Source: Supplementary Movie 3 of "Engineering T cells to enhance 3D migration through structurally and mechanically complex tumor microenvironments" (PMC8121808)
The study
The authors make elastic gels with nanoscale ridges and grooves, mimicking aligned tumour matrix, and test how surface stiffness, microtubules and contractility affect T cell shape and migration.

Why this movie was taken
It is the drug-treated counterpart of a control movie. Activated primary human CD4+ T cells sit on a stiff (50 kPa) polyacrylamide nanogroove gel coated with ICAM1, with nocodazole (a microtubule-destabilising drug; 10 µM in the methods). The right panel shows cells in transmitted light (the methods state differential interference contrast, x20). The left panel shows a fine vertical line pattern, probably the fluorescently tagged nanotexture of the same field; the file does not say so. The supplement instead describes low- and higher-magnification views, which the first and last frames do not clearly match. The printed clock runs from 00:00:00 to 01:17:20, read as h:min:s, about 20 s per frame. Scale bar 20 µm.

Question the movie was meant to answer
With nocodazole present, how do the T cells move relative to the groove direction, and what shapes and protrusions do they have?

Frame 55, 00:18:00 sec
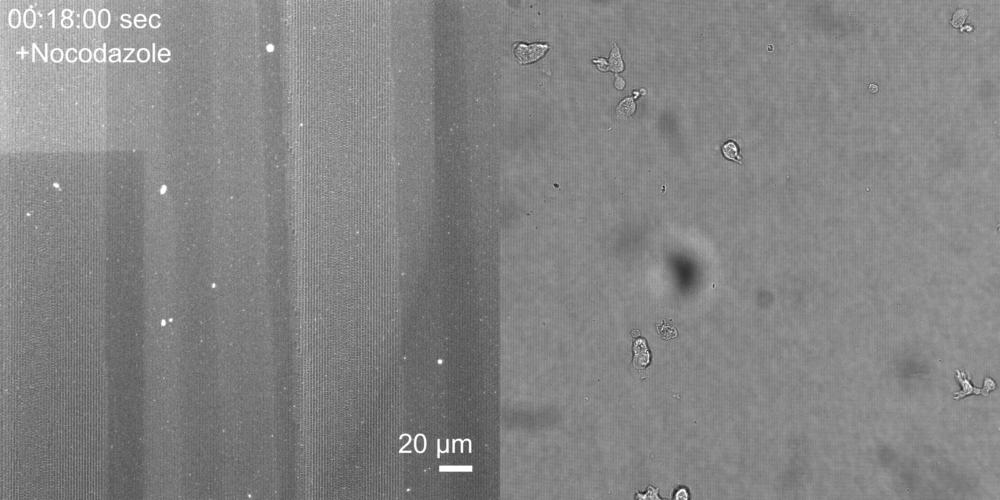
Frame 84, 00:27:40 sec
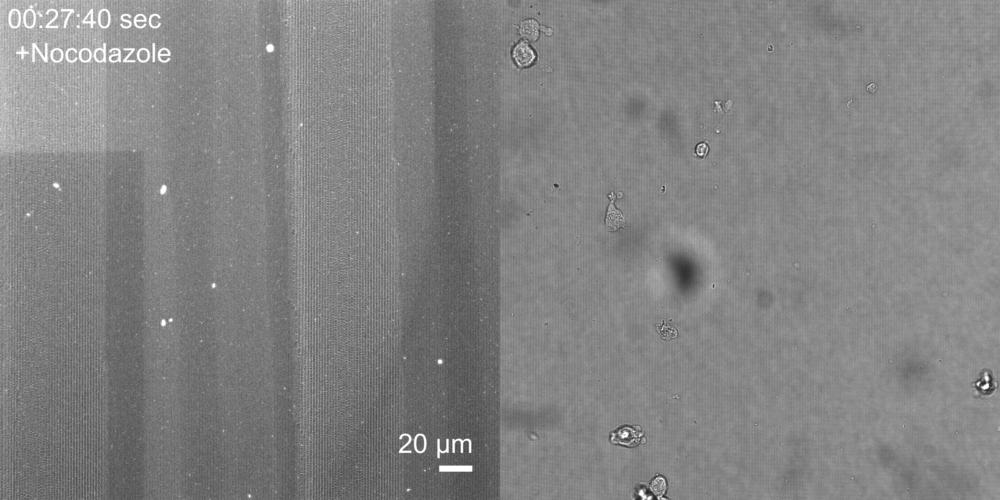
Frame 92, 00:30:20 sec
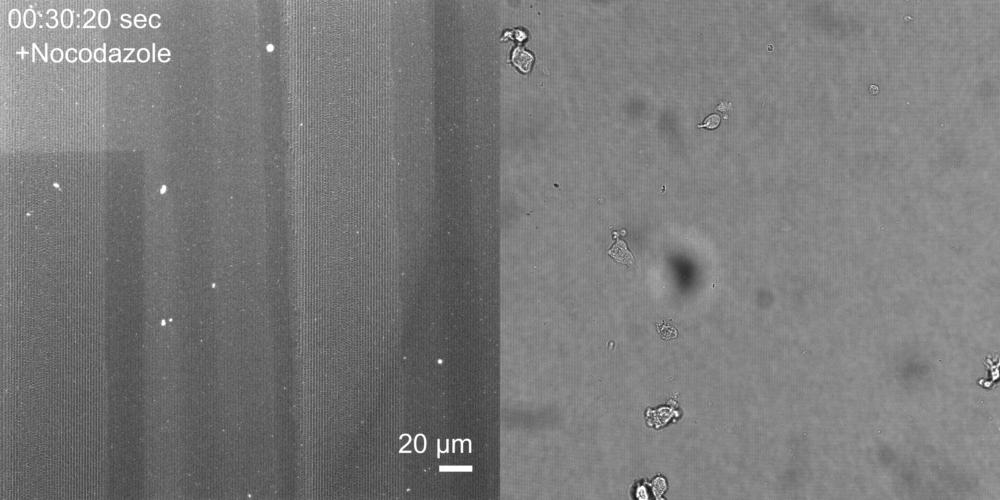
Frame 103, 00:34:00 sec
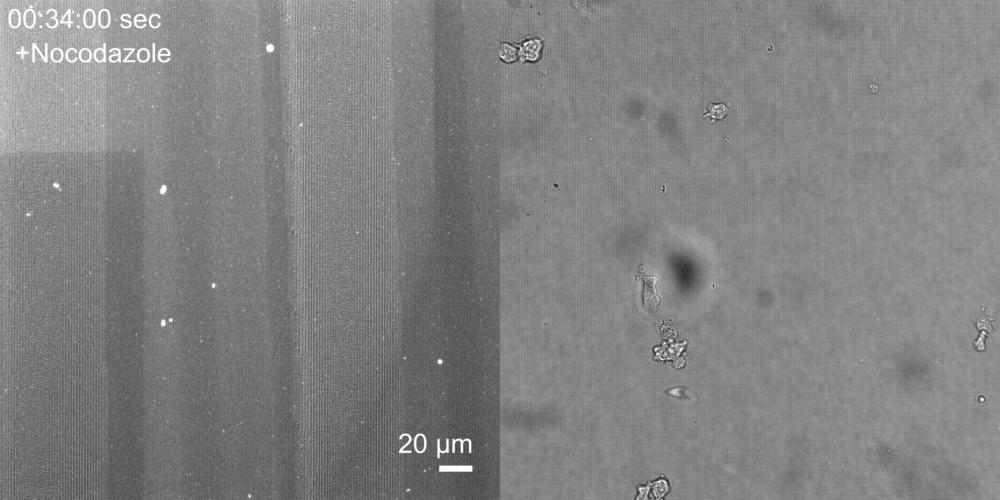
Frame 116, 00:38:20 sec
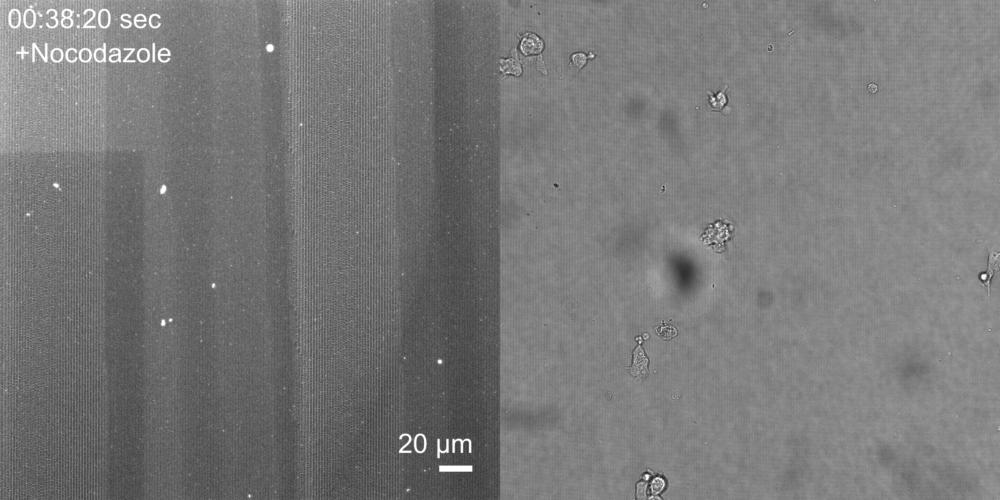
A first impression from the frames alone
A nearly divided T cell appears to take itself back. Seen: the cell stretches to about 50 µm with two ends joined by a thin strand. It ends as a small body with faint remnants some distance off. The body moves back about 13 µm in the first minute, reaches the remnants by 31:40, and they shrink and vanish by about 34:00. Known: microtubule-depleted dendritic cells can tear themselves apart when fronts compete. Inference: a near-rupture that is rescued by recoil along an unseen strand, or the re-uptake of a shed piece. Recovery has received less attention than rupture, and I do not know whether it has been described for T cells.

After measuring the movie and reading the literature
Drugged T cell nearly tears, then reels back
One T cell filmed in a microtubule-destroying drug stretched in two opposite directions to about 50 micrometres, thinned to a beaded thread between a large body and a smaller end, and then drew back together over several minutes, though whether it ever fully separated or truly took the piece back cannot be told from unlabelled images.

A migrating white blood cell normally settles on one front. Here one T cell in nocodazole makes two and is nearly pulled apart. This is a single event, and the labels that would settle continuity and uptake are absent.

The cell is alone beforehand, so both bodies come from it. From frame 66 it forms two lobes that advance in opposite directions. The span grows from about 30 to 52 um at 26:20, and the middle thins to a strand with a round bead. In the finer-sampled copy in Supplementary Movie 4 the strands can be seen. Allowing a bowed path, the upper strand is above chance in 8 of 8 frames and the lower in 5 of 8, but not in the last two before the return. An earlier straight-path test was positive above (p = 0.012) and negative below (p = 0.17), and a profile test found no upper strand in frames 77-79. The first reader's "unseen strand" is therefore partly seen; late separation remains possible.

The upper end collapses into a granular remnant while moving about 8 um toward the body. The body rounds up and returns 13 um in one minute, as first reported. Its fastest step, 23 um/min, is close to the roughly 17 um/min average of crawling cells, and it runs mainly along the groove. In the same 20 s the bead shifts 4.7 um the same way while the remnant barely moves, and no other tracked object jumps. That favours a shortening link, but it is one interval and the bead's outline doubles in it.

Contact comes by frames 88-92. The remnant shrinks at the cell edge and is gone by about 34:00. Uptake, concealment and loss look alike.

At least four other cells fork into two lobes without a thread (sampled by eye). A control cell reached 48 um as one broad body. No rate or drug effect follows.

Fig. 2 and Supplementary Figs 3 and 4 show pseudopodia, forked shapes and a uropod knob, not this event. Nearest in print, nocodazole-treated dendritic cells with competing fronts rupture. Neutrophil-like cells retract the losing front, and T cell tails held under ROCK inhibition mostly retract. A near-rupture that reverses sits between these: a new case of a known kind. A membrane and cytosol label with bleaching of one end would decide it.

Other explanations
1) True separation late on (about f83-84), then the body crawls back and engulfs or re-fuses with its fragment: about 0.2. For: no significant bead-body strand in f83-84; granular remnant; crawling-range speed. Against: strand present in f81-82; bead and body move together in f85-86.
2) Failed retraction: an attached end leaves retraction fibres and debris that detach, fade or pass under the cell, nothing taken back: about 0.18. For: no volume label; fibres and a rear knob would look like this. Against: gradual shrinkage while held at the cell edge.
3) Failed cell division: about 0.04. Against: no rounded stage before splitting, unequal parts, protrusive tips at both ends.
4) Second cell, drift, focus, splice or bulk flow: about 0.03. Against: isolation in f56-66, stable background, no shared displacement of other objects in f85-86. Local flow on a rounded, loosely held body is not fully excluded.

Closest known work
Nearest: PMC7265309 (opened). Nocodazole-treated dendritic cells with competing protrusions rupture into motile pieces in path-choice devices and fragment in collagen, not in linear channels. Same: microtubule loss, competing fronts, loss of coherence. Left as new: human T cell, open grooves, a near-rupture that reverses, in one event; the passages read do not describe pieces rejoining.
PMC10150694 (opened): HL60 cells stretch between competing fronts and the losing front retracts; no fragmentation in nocodazole. Same: a stretched tug-of-war resolved by retraction. Differs: no beaded thread or remnant in the passages read.
PMC2808253 (opened): nocodazole-treated T cells are often elongated, lack a stable uropod and bleb; with Y-27632, long attached tails mostly retract. Differs: no bipolar near-split in the passages read.
PMC6414652 (abstract only): matrix recoil moves cells; different mechanism.

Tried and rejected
Speed as proof of recoil: overlaps crawling. Straight-path strand test on the body side: not significant, p = 0.17. Profile test f77-79, upper strand: not above control. Bowed-path test: body side fails in f80, 83, 84. Length scan over 35 um: hits include clusters, thin strands are cut, no rate possible. Total projected area, about 250-300 um2: not a volume. Movie 4 scale bar: conflicts twofold with the groove period. Bulk drift in f85-86: none. Searches for fragment reuptake and strand recoil: no matching paper.

